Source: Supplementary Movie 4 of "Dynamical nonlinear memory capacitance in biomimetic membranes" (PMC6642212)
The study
The authors join two lipid-coated water droplets in oil so that a planar lipid bilayer forms where they touch, apply voltages across it, and measure its electrical and geometrical properties. No cells are involved.

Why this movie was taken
It records one such membrane, made of the synthetic lipid DPhPC in hexadecane oil, while a sinusoidal voltage is applied; a companion movie uses decane. The droplets (about 200 nL each, salt solution) are anchored on two wire-type Ag/AgCl electrodes with agarose-coated ball ends, one per droplet. This is a bright-field view from below through a 4x objective; there is no fluorescence. The bilayer lies at the contact between the droplets and is seen edge-on. The authors extracted its minor axis radius from such images with a MATLAB script; the blue asterisks are not explained but probably mark the two detected ends of the contact line. The file has 100 frames; voltage amplitude, frequency, frame interval and scale are not given for this movie, and no clock is printed.

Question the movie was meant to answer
Does the geometry of the contact between the droplets change while a sinusoidal voltage is applied, and if so how?

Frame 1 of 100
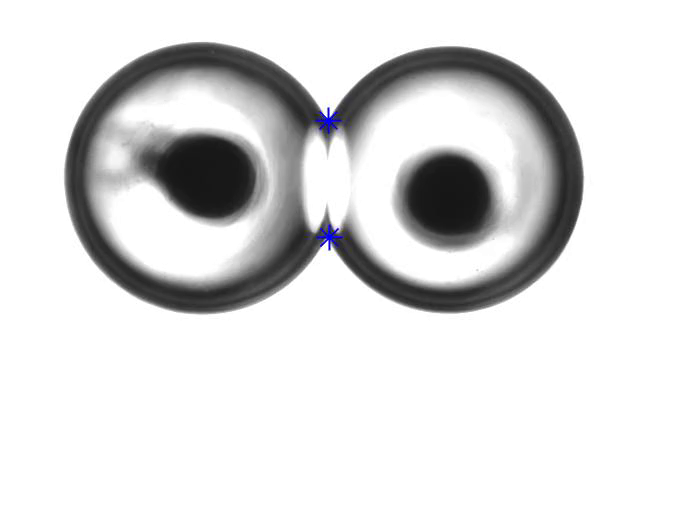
Two salt-water droplets in hexadecane are joined by a lipid membrane, a cell-free model of the insulating core of a cell membrane. Each droplet carries a DPhPC monolayer, with headgroups in the water and branched tails in the oil. Where the droplets meet, the monolayers adhere and squeeze out most of the oil between them, leaving a bilayer only a few nanometres thick. An annulus of oil and lipid at its rim lets the membrane widen or narrow.

The bilayer blocks ions, so it behaves as a capacitor charged through the electrodes, whose ball ends are probably the dark bodies inside the droplets. In other droplet bilayers, charging lowers the membrane's effective tension roughly with voltage squared, so the monolayers zip together further (electrowetting), and it can also thin the membrane. The experiment tests whether a sinusoidal voltage changes the contact in this way; voltage of either sign should widen it.

The droplets are already adhering without having fused: they keep separate rounded outlines meeting at sharp notches, and the marked contact spans a little over two-fifths of a droplet's diameter. The bilayer itself is far too thin to resolve, and the voltage phase is unknown, so this width is a reference, not necessarily the zero-voltage state.

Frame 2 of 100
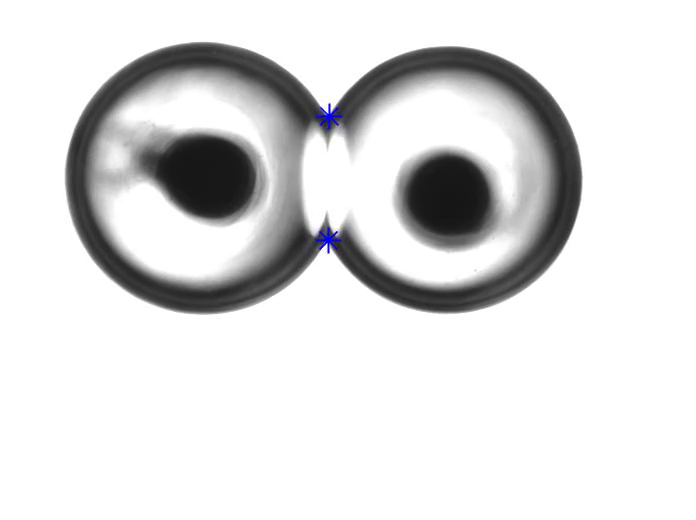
The membrane is wider: the two monolayers have zipped together over more of the droplets' facing surfaces, so additional bilayer has formed at the rim. The marked contact is about 6% longer than in frame 1, roughly 12% in area if the membrane stays the same shape. The notches between the droplets have moved outward at both ends, and the dark cusps inside the contact are further apart too, so this is not just marker jitter. The two frames need not be consecutive in time, so this growth gives no speed for the rim.

The droplets' far edges lie slightly further inward while the electrode bodies stay put, as expected if the droplets are drawn closer by the growing contact. The likely cause is electrowetting: a rising voltage of either sign lowers the bilayer's tension, and the less tense monolayers outside pull the rim outward, probably expelling oil into the annulus. Slow adhesion without voltage could also widen the contact, but only a voltage-driven change should reverse as the sine wave falls. Any thinning cannot be seen here.

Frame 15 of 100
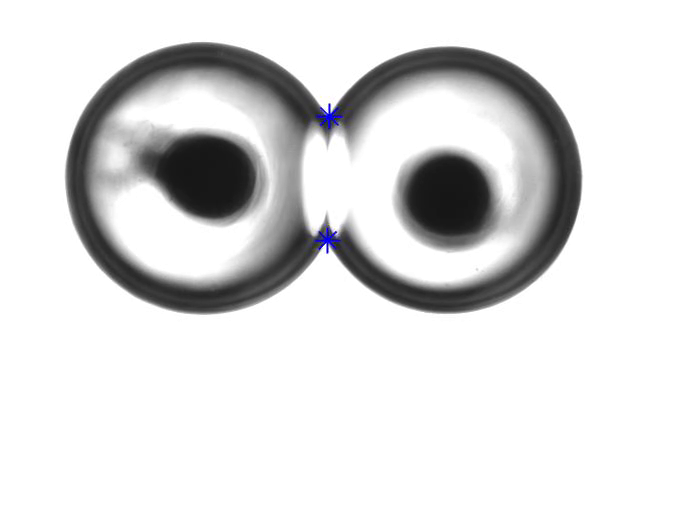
The membrane has now partly unzipped and zipped up again, so its rim can move both ways. The contact in frame 3 is slightly longer than in frame 2, then both ends move inward to about 4–5% below that maximum by frames 9–11, and they separate again by frame 15 to nearly the frame 2 length. The dark cusps inside the contact follow the same sequence, which argues against marker jitter alone, although the change is small. Frame 13 sits slightly wide of the smooth advance from frame 12 to frame 14 and may be out of sequence, but the reversal does not depend on it.

This reversal favours electrowetting over slow spontaneous adhesion. As the voltage magnitude falls, bilayer tension probably recovers and the rim retreats, returning lipid to the droplet monolayers and drawing oil back from the annulus; the next half-cycle, of either polarity, would widen it again.

Even at its narrowest here, the contact stays wider than in frame 1. Perhaps viscous drag at the rim keeps it from fully relaxing between voltage peaks, leaving a ripple on a voltage-widened mean. Without the voltage trace, the period and lag remain unknown.

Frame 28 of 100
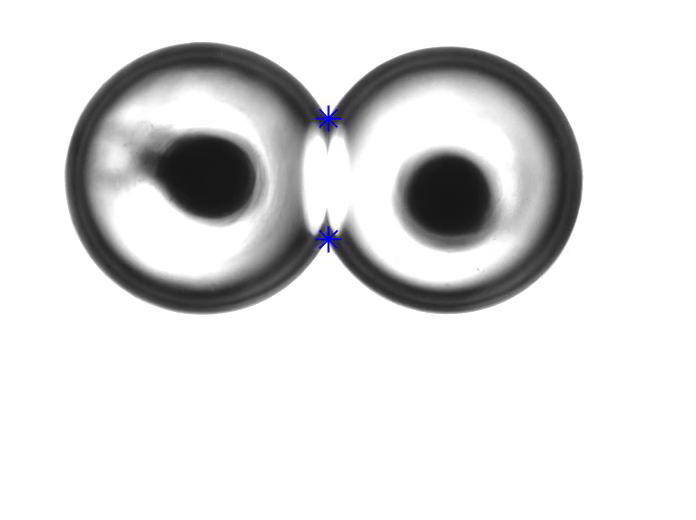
The membrane completes a second widening and then unzips again, so its rim is cycling rather than creeping. The contact lengthens by about 2% to a maximum near frame 19, then both ends retreat, leaving it roughly 5% shorter by frames 26–28, where the shrinkage has almost stopped. That is about 10% of the area if the membrane keeps its shape. The dark cusps inside the contact follow the ends inward, and the droplets' far edges shift very slightly outward, as expected when droplets of fixed volume share less membrane.

This repeat strengthens the electrowetting explanation: spontaneous adhesion would not reverse twice. As the voltage magnitude falls, the bilayer's tension probably recovers, and the rim peels back into two monolayers with oil refilling the gap. The contact returns to about its previous minimum, so little lasting growth accumulates between cycles. Because voltage of either sign widens the membrane, two such swings probably make up one voltage period, though this cannot be tested without the voltage trace.

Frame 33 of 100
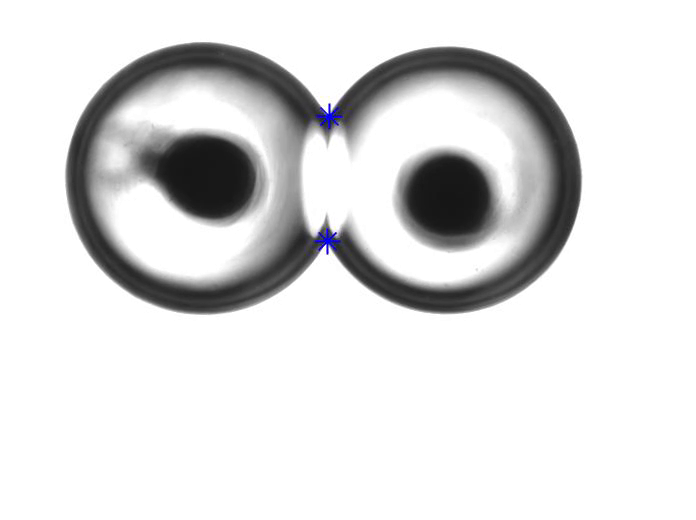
The membrane has turned from unzipping to zipping and begins a third widening. Its rim stays almost still through frame 29, then both ends advance outward from frame 30, lengthening the contact by about 3–4% by frame 33, or roughly 7–8% in area if its shape is unchanged. The dark cusps inside the contact separate as well, and the droplets' far edges draw in very slightly, so the droplets are again sharing more membrane.

The voltage magnitude is probably rising once more, so charge stored across the bilayer lowers its tension and the surrounding monolayers pull the rim outward, squeezing oil into the annulus. The pause at the minimum fits a smooth turning point, where driving force and rim drag nearly balance; the rim may therefore lag the voltage, but the frames cannot show by how much. The contact has nearly regained its previous maximum without the droplets fusing, so the bilayer survives repeated remodelling at its edge.

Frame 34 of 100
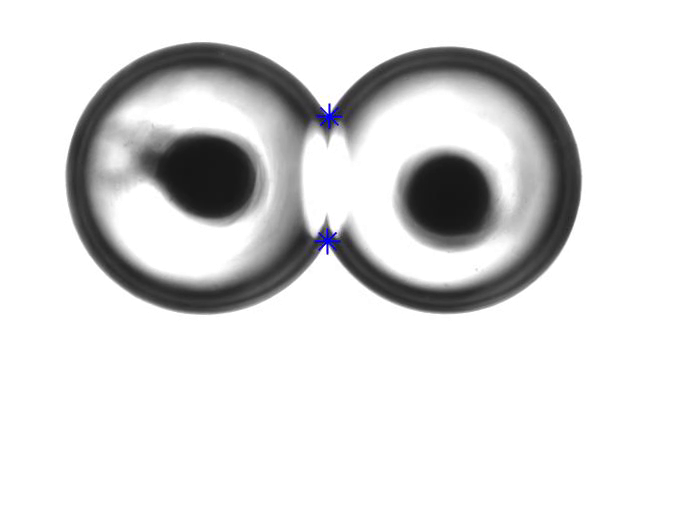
The membrane is still widening, but by so little in this step that the marked ends of the contact do not register it. The dark cusps inside the contact move about 1–2% further apart, and the droplets' far edges draw in by about as much as in the step before, so the two monolayers are probably still zipping together at the rim. The marked contact itself is unchanged, because its ends are resolved only to about 1% of its length.

The contact is close to its earlier maximum, so a turning point should be near. There the outward pull from the lowered bilayer tension would be nearly balanced, and unzipping should follow as the voltage magnitude falls. Growth beyond the earlier maximum would instead mean that the rim was still catching up with the voltage.

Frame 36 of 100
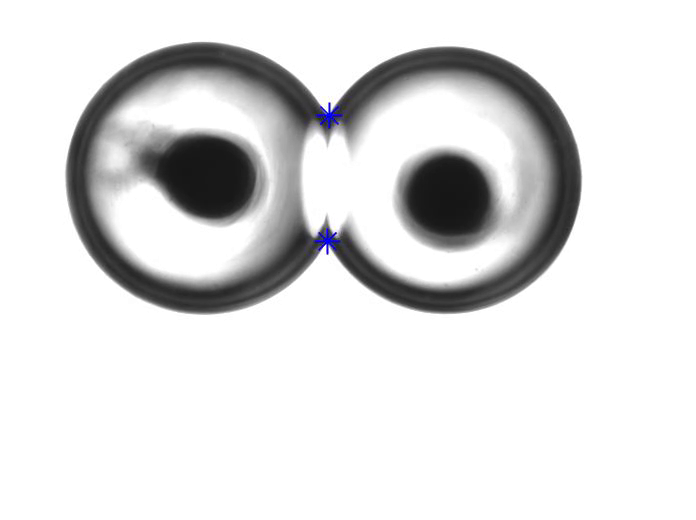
The membrane reaches the widest part of this cycle and its rim nearly stops. The contact at frame 36 matches frame 34 to within about 1%, the dark cusps are no more than slightly further apart, and the droplets' far edges stay where they were. The zipping of the previous frames has therefore ended, and unzipping has not yet begun, as expected near the peak of voltage magnitude.

Frame 35 shows a contact about 3% shorter, with both ends and the dark cusps further inward, so that image does show a narrower membrane. Complete unzipping and recovery in two steps would be much faster than the earlier cycles, in which the rim took several frames to travel that far. The image is most probably out of sequence. If images numbered beyond 100 were ordered by name rather than number, image 13 would fall here, between 129 and 130, and frames 1 and 2 would be images 1 and 10. On that reading frames 34 and 36 are consecutive, and the membrane did not dip at all.

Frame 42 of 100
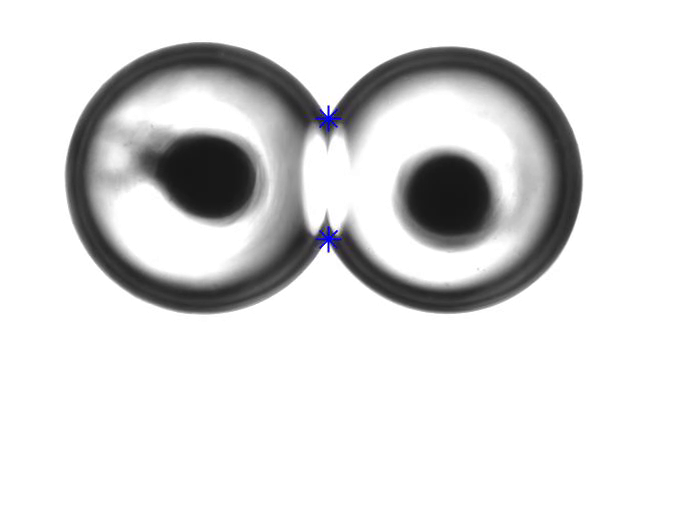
The membrane is unzipping for a third time, so the return expected from the second cycle has arrived. Its rim barely moves through frame 38, then both ends retreat, leaving the contact about 4% shorter by frame 42, or roughly 8% less area if its shape is unchanged. The dark cusps follow inward and the droplets' far edges shift very slightly outward, as fixed-volume droplets sharing less membrane should. The rim has not clearly stopped, so this may not yet be the minimum.

The voltage magnitude has probably passed its peak: as charge leaves the bilayer its tension recovers, and the edge peels back into two monolayers as oil re-enters the gap. The slow start fits a smooth turning point with viscous drag at the rim.

Because this loss is spread over several frames, the abrupt 3% dip and recovery around frame 35 looks even less like real rim motion, supporting the suspicion that it is out of sequence.

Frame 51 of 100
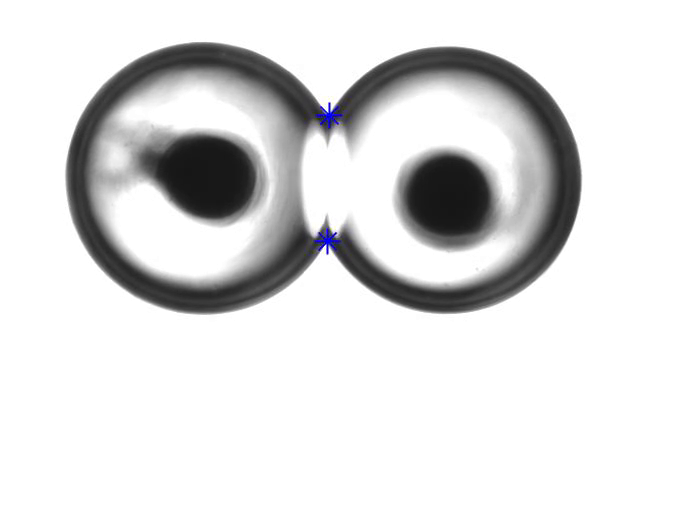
The membrane reaches its narrowest state and begins a fourth widening, so frame 42 was already at or very near the minimum. Its rim stays almost still through frame 45, then both ends move outward from about frame 47, lengthening the contact by roughly 4% by frame 51, or about 8–9% in area if its shape is unchanged. The dark cusps separate and the droplets' far edges draw in slightly, so the monolayers are again zipping together over more shared surface.

The voltage magnitude is probably rising again and lowering the bilayer's tension. The timing adds evidence: this turning point follows the previous minimum by about 16 frames, similar to the spacing of the last two maxima. Such regularity points to a rim paced by the periodic voltage rather than spontaneous adhesion or drift. The contact regains about what it lost, so remodelling remains largely reversible, with no clear lasting growth or fusion.

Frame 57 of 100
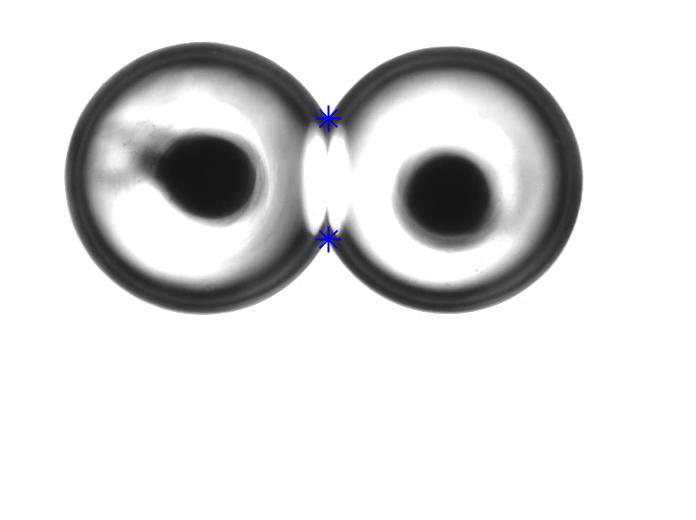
The membrane finishes its fourth widening and starts unzipping again. Its rim hardly moves through frames 52–53, where the contact is longest, then both ends retreat, leaving it about 3% shorter by frame 56. The dark cusps follow inward, and the droplets' far edges move very slightly outward while the electrodes stay put.

The voltage magnitude has probably passed its peak, so bilayer tension is recovering and the edge is peeling back into two monolayers as oil re-enters. This maximum comes about 16–17 frames after the previous one, matching the earlier spacing, and it is no more than about 1% wider. That suggests the rim is following a steady periodic drive, with little lasting growth.

Frame 57 is narrower still, about 5% below the maximum, but the dark cusps jump inward in that single step by two to three times their usual movement. In images ordered by name, frame 57 would be image 15, taken much earlier, when the membrane was near the bottom of another cycle. Only the retreat through frame 56 is secure as continuous motion.

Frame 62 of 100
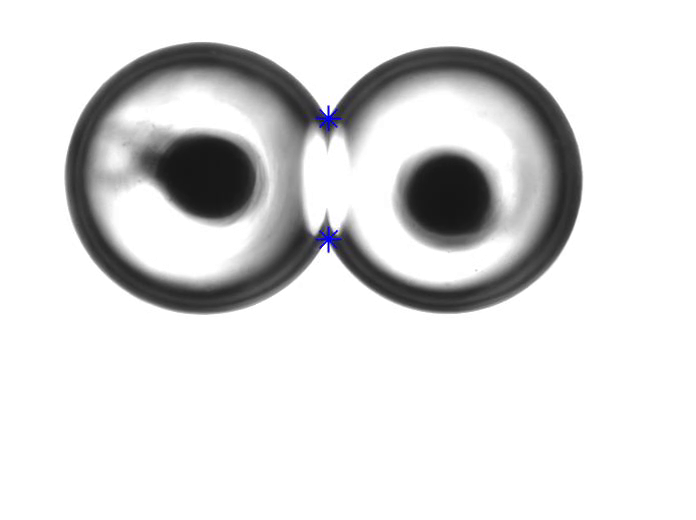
The membrane passes through the bottom of a cycle and its edge has just begun to zip outward again. The contact is narrowest in frames 59–60, about 6% shorter than at the maximum in frames 52–53. By frame 62 it is about 1% longer, the dark cusps are slightly further apart and the droplets' far edges have drawn in a little, a small but consistent sign of a new widening.

The voltage magnitude has probably passed its low point, where bilayer tension is highest and little force pulls the rim outward. The near-still rim in frames 59–61 fits a smooth turning point with drag at the rim.

This minimum probably does not belong to the retreat seen through frame 56. Frame 58 continues that retreat, but frame 57 before it and frames 59–62 after it fit together as one smooth trough, as images 15–19 would in a series ordered by name, with image 150 between 15 and 16. The droplets are also slightly further apart than at earlier minima. These images would then come from early in the recording, and the apparently unbroken 16–17-frame spacing would arise because the splice happens to join matching phases of the cycle.

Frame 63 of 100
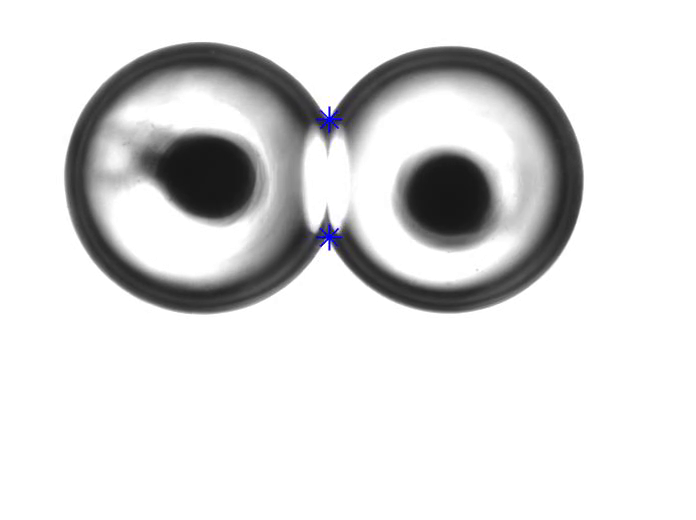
The membrane shown here is much less zipped together than in the frame before: the contact is about 3% shorter, roughly 5% in area if its shape is unchanged. Both ends lie further inward, the dark cusps are clearly closer together and the droplets' far edges further apart, while the electrodes stay put. The difference is therefore in the membrane, not only in the markers.

It is unlikely to be unzipping at this moment. The rim had just begun to move outward in frame 62, and a reversal this large in one step would be far faster than any gradual retreat. The membrane instead resembles frame 1 more than any other frame so far, and it is only slightly wider.

Ordering images by name explains this: image 2 would fall here, directly after image 19. Frames 1 and 63 would then be neighbours in time. Together they show the membrane at its narrowest, with its rim just starting to advance, probably as charging begins to lower bilayer tension. The trough at frames 59–61 therefore remains the bottom of an ordinary cycle.

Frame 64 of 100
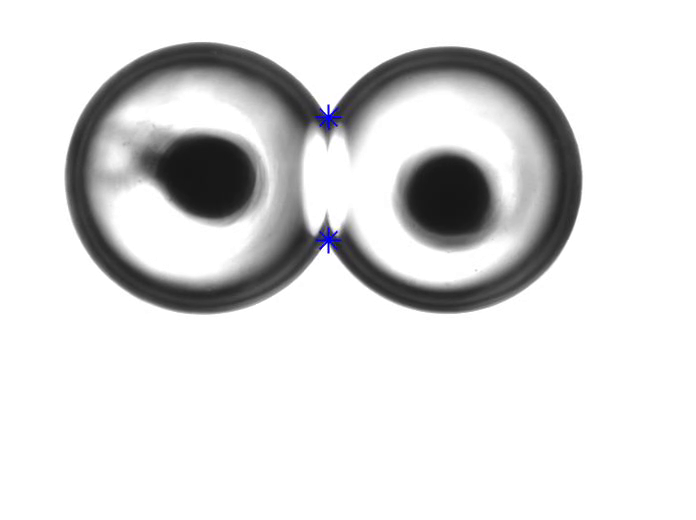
The membrane is zipping outward, continuing the widening that had just begun in frame 62. Leaving out frame 63, the contact is about 2% longer than in frame 62, the dark cusps have separated further and the droplets' far edges have drawn in, while the electrode bodies stay put. The voltage magnitude is probably rising, so bilayer tension is falling and the surrounding monolayers pull the rim outward.

Against frame 63 alone the contact is 4–5% longer, but this should not be read as a sudden regrowth. In a series ordered by name, frames 62 and 64 would be the consecutive images 19 and 20, with image 2 inserted between them. The smooth continuation across the gap supports that, and it argues against a real loss of voltage in frame 63.

In true order this would be only the second widening of the recording. The first would have carried the rim from the narrow state of frame 1 to the wider contact of frame 2.

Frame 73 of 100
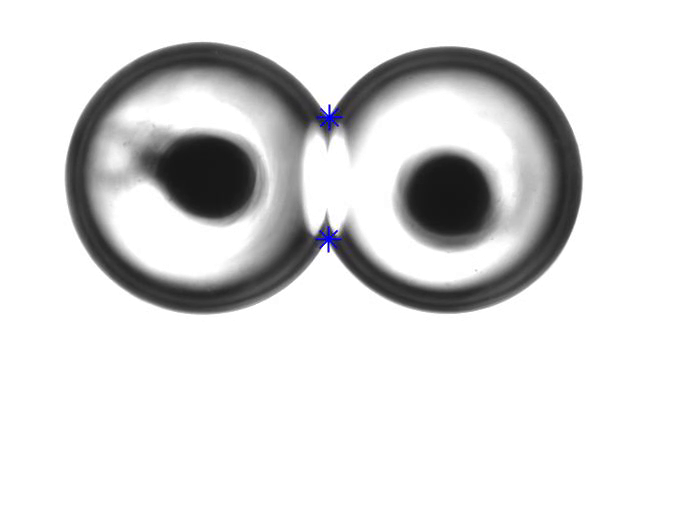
The membrane completes its widening and is unzipping again, so the monolayer edge moves smoothly both ways. The contact lengthens by about 2% to its longest near frames 68–69, is slightly shorter by frames 70–71, and is roughly 3% below the maximum by frame 73, or about 6–7% in area if its shape is unchanged. Both ends retreat, leaving the contact about 1% shorter than in frame 64. The electrodes stay put.

The voltage magnitude has probably passed another peak: bilayer tension is recovering, and the rim is peeling back into two monolayers as oil re-enters. No trace of the narrow state in frame 63 remains in these frames, which supports a sequence fault rather than a real disturbance.

This peak is about 1% narrower than those at frames 19 and 52–53, and the droplets' far edges stay slightly further apart. If these images come from earlier in the recording, as ordering by name would imply, the membrane was still gaining a little width from cycle to cycle. The retreat has not clearly stopped, so frame 73 need not be the minimum.

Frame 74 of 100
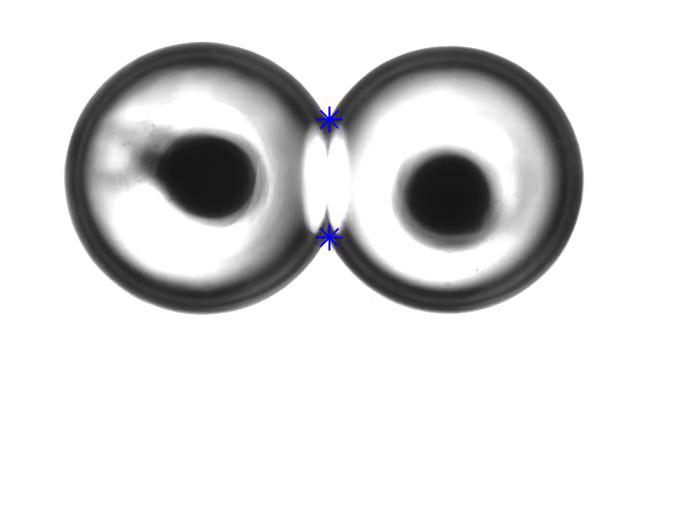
The membrane is again shown in a much less zipped state. The contact is 3–4% shorter than in frame 73, about 7% less area if its shape is unchanged; the dark cusps are closer together and the droplets' far edges slightly further apart, while the electrodes stay put.

Falling voltage would raise bilayer tension and move the rim this way, but this single step exceeds the preceding four-frame loss and ends well below the usual floor of a cycle. The image more probably belongs near the start of the recording. It comes 11 frames after frame 63, exactly where image 3 would fall in a series ordered by name, between images 29 and 30.

Put beside frames 1 and 63, it gives the membrane's first steps in order. The dark cusps separate and the droplets' far edges draw in slightly from each of these images to the next, so the monolayers are zipping together steadily from the narrowest state. A rising voltage that lowers bilayer tension is the likeliest driver, although continued spontaneous adhesion could contribute.

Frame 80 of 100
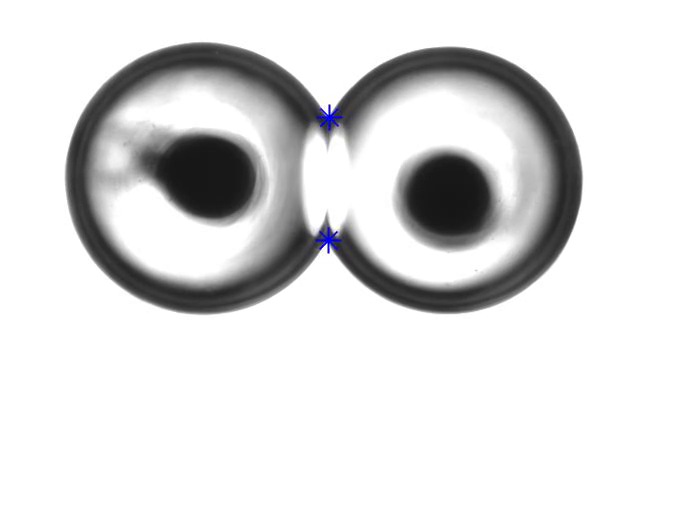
The membrane passes the bottom of its cycle and its edge zips outward again. Frame 75 is only about 1% narrower than frame 73, so leaving out frame 74 the ordinary slow retreat simply continues. The contact is narrowest around frames 76–77, then lengthens by about 3% to frame 80. Both ends advance, and the droplets' far edges draw in very slightly while the electrodes stay put.

The immediate return to the cycle shows that frame 74 was an isolated image out of sequence rather than a real change in drive. An 11-frame spacing would put another such image at frame 85.

The slow turn fits low voltage magnitude, with bilayer tension near its highest; rising voltage is now probably lowering that tension again and driving oil out at the rim. The minimum is 16–17 frames after the last. With one out-of-sequence image for every ten in order, this spacing is about 15 true images, so each swing of the membrane probably lasts about that long.

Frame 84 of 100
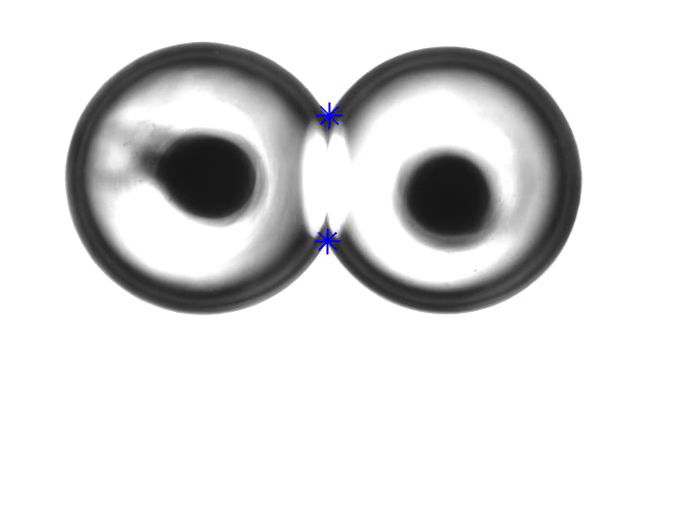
The membrane widens to the top of this cycle, its edge zipping the two monolayers together into new bilayer. The contact lengthens by about 2% in small outward steps from frame 80 to frame 84, roughly 4% in area if its shape is unchanged. The dark cusps draw slightly apart and the droplets' far edges move very slightly inward, while the electrodes stay put.

The voltage magnitude is probably still high enough to keep bilayer tension low, so the surrounding monolayers pull the rim outward and oil drains into the annulus. This gradual advance looks like drag-limited rim motion, unlike the isolated narrow images at frames 63 and 74.

Since its narrowest state near frame 77, the membrane has gained about 5%, a full ordinary swing. In the last step the cusps and far edges hardly move, so the rim is at or very near its turning point. A single narrow image at frame 85 followed by a return would fit the ordering by name; sustained retreat would mean ordinary unzipping.

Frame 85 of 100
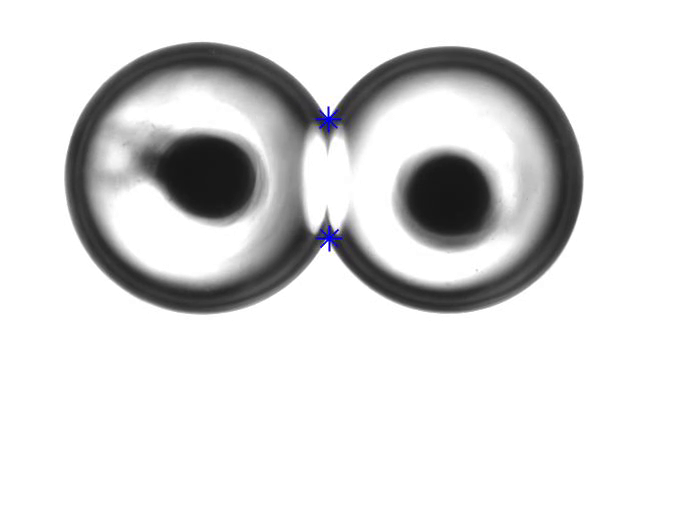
The membrane is again shown with much less bilayer zipped together. The contact is 5–6% shorter than in frame 84, or about 11% less area if its shape is unchanged. The dark cusps are closer together, and the droplets' far edges lie slightly further out while the electrodes stay put, so this image does show a smaller membrane rather than misplaced markers.

Rising bilayer tension would move the rim this way, and a turning point was due, but retreats of this size otherwise take several frames. The image falls 11 frames after frame 74, where image 4 would come in a series ordered by name, so it almost certainly belongs near the start of the recording.

Its place there fits the membrane's growth. The dark cusps are further apart and the droplets closer together than in frames 1, 63 and 74, in that order, and the contact is now about 2% longer than in frame 1. The rim is thus still advancing steadily in this early widening, probably as rising voltage lowers bilayer tension and oil leaves the gap.

